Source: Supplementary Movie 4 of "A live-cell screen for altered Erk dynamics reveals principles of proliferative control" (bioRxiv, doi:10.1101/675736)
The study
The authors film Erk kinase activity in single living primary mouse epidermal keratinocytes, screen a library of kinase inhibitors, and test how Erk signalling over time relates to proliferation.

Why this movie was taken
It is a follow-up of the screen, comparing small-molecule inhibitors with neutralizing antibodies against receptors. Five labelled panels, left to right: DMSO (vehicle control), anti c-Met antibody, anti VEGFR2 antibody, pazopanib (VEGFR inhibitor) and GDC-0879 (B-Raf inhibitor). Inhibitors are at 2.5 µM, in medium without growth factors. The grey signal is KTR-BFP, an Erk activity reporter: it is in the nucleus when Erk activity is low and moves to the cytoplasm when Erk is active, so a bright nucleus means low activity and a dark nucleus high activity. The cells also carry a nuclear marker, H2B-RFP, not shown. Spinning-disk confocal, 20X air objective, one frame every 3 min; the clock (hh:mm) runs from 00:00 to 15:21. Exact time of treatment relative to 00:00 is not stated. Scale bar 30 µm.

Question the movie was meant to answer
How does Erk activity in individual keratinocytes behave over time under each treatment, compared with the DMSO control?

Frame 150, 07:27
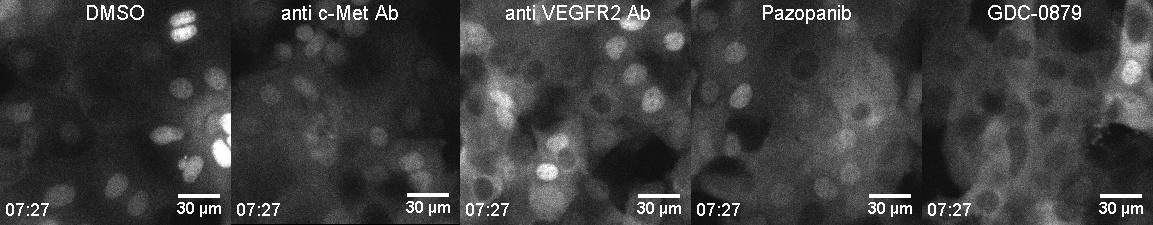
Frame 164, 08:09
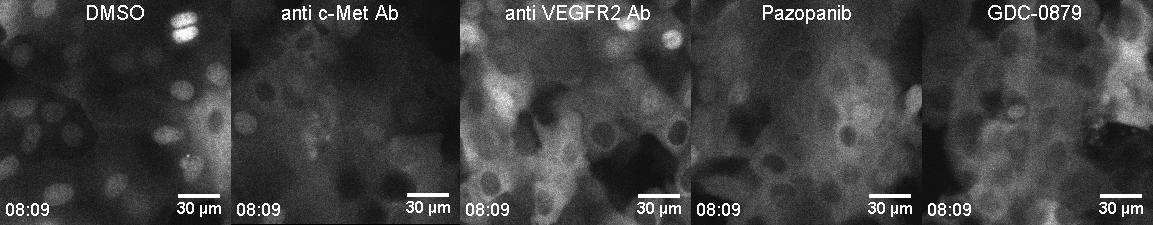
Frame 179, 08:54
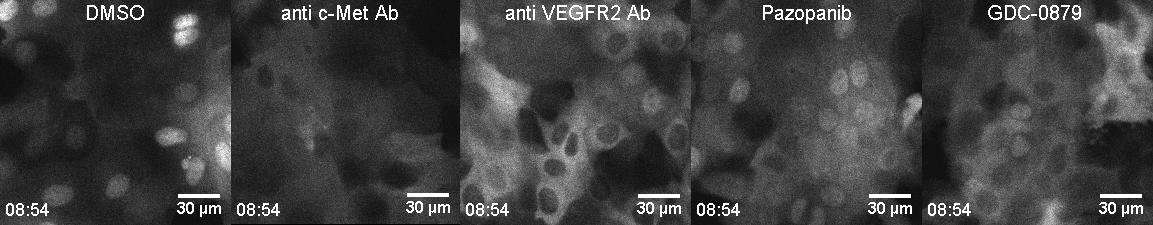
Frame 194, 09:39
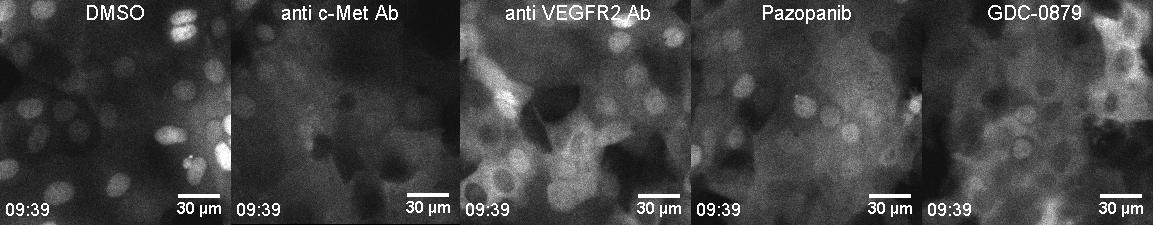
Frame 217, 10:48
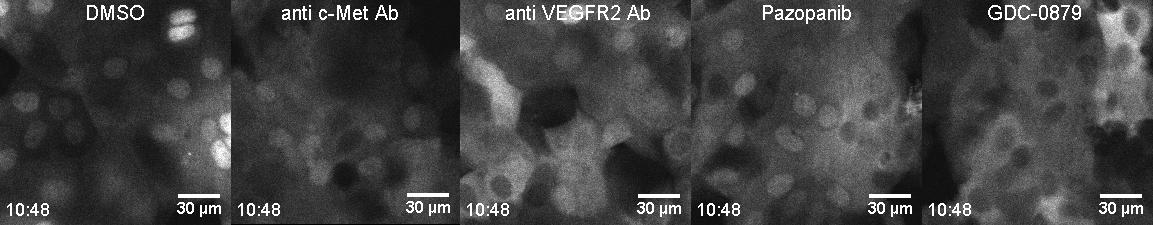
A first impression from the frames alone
Low-Erk window after mitosis, up to about two hours, despite paradoxical activation, and unequal between sisters. Frames: after the mitosis beginning about 06:42 the upper daughter fills with KTR from 07:51 and the lower one only from about 08:15, more weakly. Both stay nuclear until about 10:12 while surrounding cells exclude the reporter. A second GDC-0879 division again gives filled daughters from 14:15, but its upper daughter is already releasing KTR by 15:15, so the window varies. KTRs equilibrate within minutes in other work, so two hours is hard to explain by import kinetics alone. Inference: the pathway is actively held off, or Raf dimers or Ras input must be rebuilt, after mitosis. The 24 min sister lag could be unequal inheritance or different focal height.

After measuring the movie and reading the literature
Newborn skin cells switch Erk low despite drug
In skin cells whose Erk signal is held high by a B-Raf drug, all six daughters from three divisions turned Erk-low, for two hours or more in the one division followed to the end, but non-dividing cells under the same drug and daughters without it also show low spells of one to two hours, so the pause is not shown to be caused by division.

The decisive comparison, how often non-dividing cells go Erk-low at the same clock time as daughters, could not be made: automated counting failed. Any causal role of division is therefore untested.

Keratinocytes given the B-Raf inhibitor GDC-0879 hold Erk high, so their nuclei look dark. The first reader saw newly divided cells turn bright-nucleated for up to two hours and proposed that the pathway is held off, or must be rebuilt, after mitosis.

The observation holds. Six of six daughters from three divisions fill. In the first, a furrow forms at 07:21; the upper daughter fills from 07:48 and the lower from about 08:15. Both stay filled until about 10:10, after which the lower becomes clearly dark. The 24-27 min sister difference spans eight or nine frames, though focus cannot be excluded for the upper one. The second division fills from 14:12, and its upper daughter is dimming, still filled, at 15:15. A third division was missed by the first reader. Four of the six windows are cut off by the end of the movie, so the two-hour length rests on one division.

The interpretation holds only in part. Four of four traced non-dividing nuclei under the same drug go from dark to bright and back, staying filled for about 50 min to two hours. These were chosen because they were visible, and all fall in the first two and a half hours, when the drug response may not have settled. The paper plots such slow valleys and describes long, low-frequency pulses.

There is no general post-mitotic block. Four of four daughters without Raf inhibitor fill and then empty within 36-48 min of the furrow. One untreated daughter afterwards looks filled for nearly two hours, so even that length does not need the drug. The one traced treated daughter in S3 excluded the reporter first and filled about an hour after division, which simple loss and rebuilding does not predict.

A division bias remains possible: after about 03:20 most sheet nuclei are dark or neutral, except daughters. Against it, edge cells stayed bright until about 07:40 without a seen division, two bright bodies persisted in S3, and one interphase nucleus filled weakly.

Low Erk in newborn cells, with variable restart and unequal sisters, is already described in embryos as mitotic erasure, and sister differences are known in zebrafish endothelium. Only the drug and cell type are left as new. Tracking many divisions with the hidden H2B channel against clock-matched interphase cells would settle it.

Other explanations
1. Mitotic erasure with slow, variable restart, about 25%. For: 6 of 6 main-panel daughters fill; published in embryos. Against: filling starts 27-45 min after the furrow in division 1; 1 of 1 traced S3 daughter excluded the reporter first (0.71-0.78, 03:12-03:36); division 3 fills, empties and refills; 4 of 4 daughters without Raf inhibitor fire within 36-48 min.
2. Import or nuclear rebuilding alone, about 5%. Against: the same reporter empties and refills within 10-20 min in S1 and anti-VEGFR2 daughters.
3. Loss of CDK1 acting on this original KTR at mitotic exit: may contribute to the start, but does not explain windows ending hours later. Untested; no phosphosite-dead control or phospho-Erk staining exists here.
4. Focus or height for the sister difference: not excluded for division 1's upper daughter, which fades without going dark; unlikely for the lower, which inverts. H2B is not shown.
5. Unsettled drug response: may explain the early interphase windows, all in the first 2.5 h (imaging began 30 min after addition in the screen; not stated for this movie). If so, those windows are a weaker comparison for the late daughters, which would favour rival 1.

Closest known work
PMC7615346 (opened in passages), nearest: daughters start with low reporter ratio, restart with variable kinetics, neighbouring sisters can differ; phospho-Erk loss confirmed by staining; CDK1 affects the original KTR. Differs: zebrafish and Drosophila embryos, restart 5-45 min, no Raf inhibitor. What is left as new: only the setting (keratinocytes under a paradox-activating Raf inhibitor) and a two-hour length seen completely in one division.
PMC8175085 (opened in passages): endothelial sisters differ in Erk reporter after cytokinesis, most about 21 min. Differs: tip/stalk identity, no drug.
PMC8918804 (opened in passages): KTR in mouse ES cells from birth to division; pulses more prevalent early in the cycle, the opposite tendency.
PMC11601706 (opened in passages): B-Raf inhibitors paradoxically activate ERK-KTR in human keratinocytes; passages read do not treat division.
PMC10257726 (abstract listing only, not opened): Raf activity and pulsatile ERK in ES cells.

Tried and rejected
Automated counting of filled nuclei picked up cytoplasm between dark nuclei and was dropped, so no rate or significance is given. S5 was opened to see daughters receive light-driven Ras input; no division seen at sampled frames. A low-reporter cell dividing in the main panel at about 04:27-05:15 and one in S3 could not be scored. A neutral stretch in one interphase nucleus (0.93-1.04, 05:57-08:12) was not counted as a low window. My earlier statement that treated daughters stay low far longer than untreated ones was withdrawn because of the untreated S1 daughter.

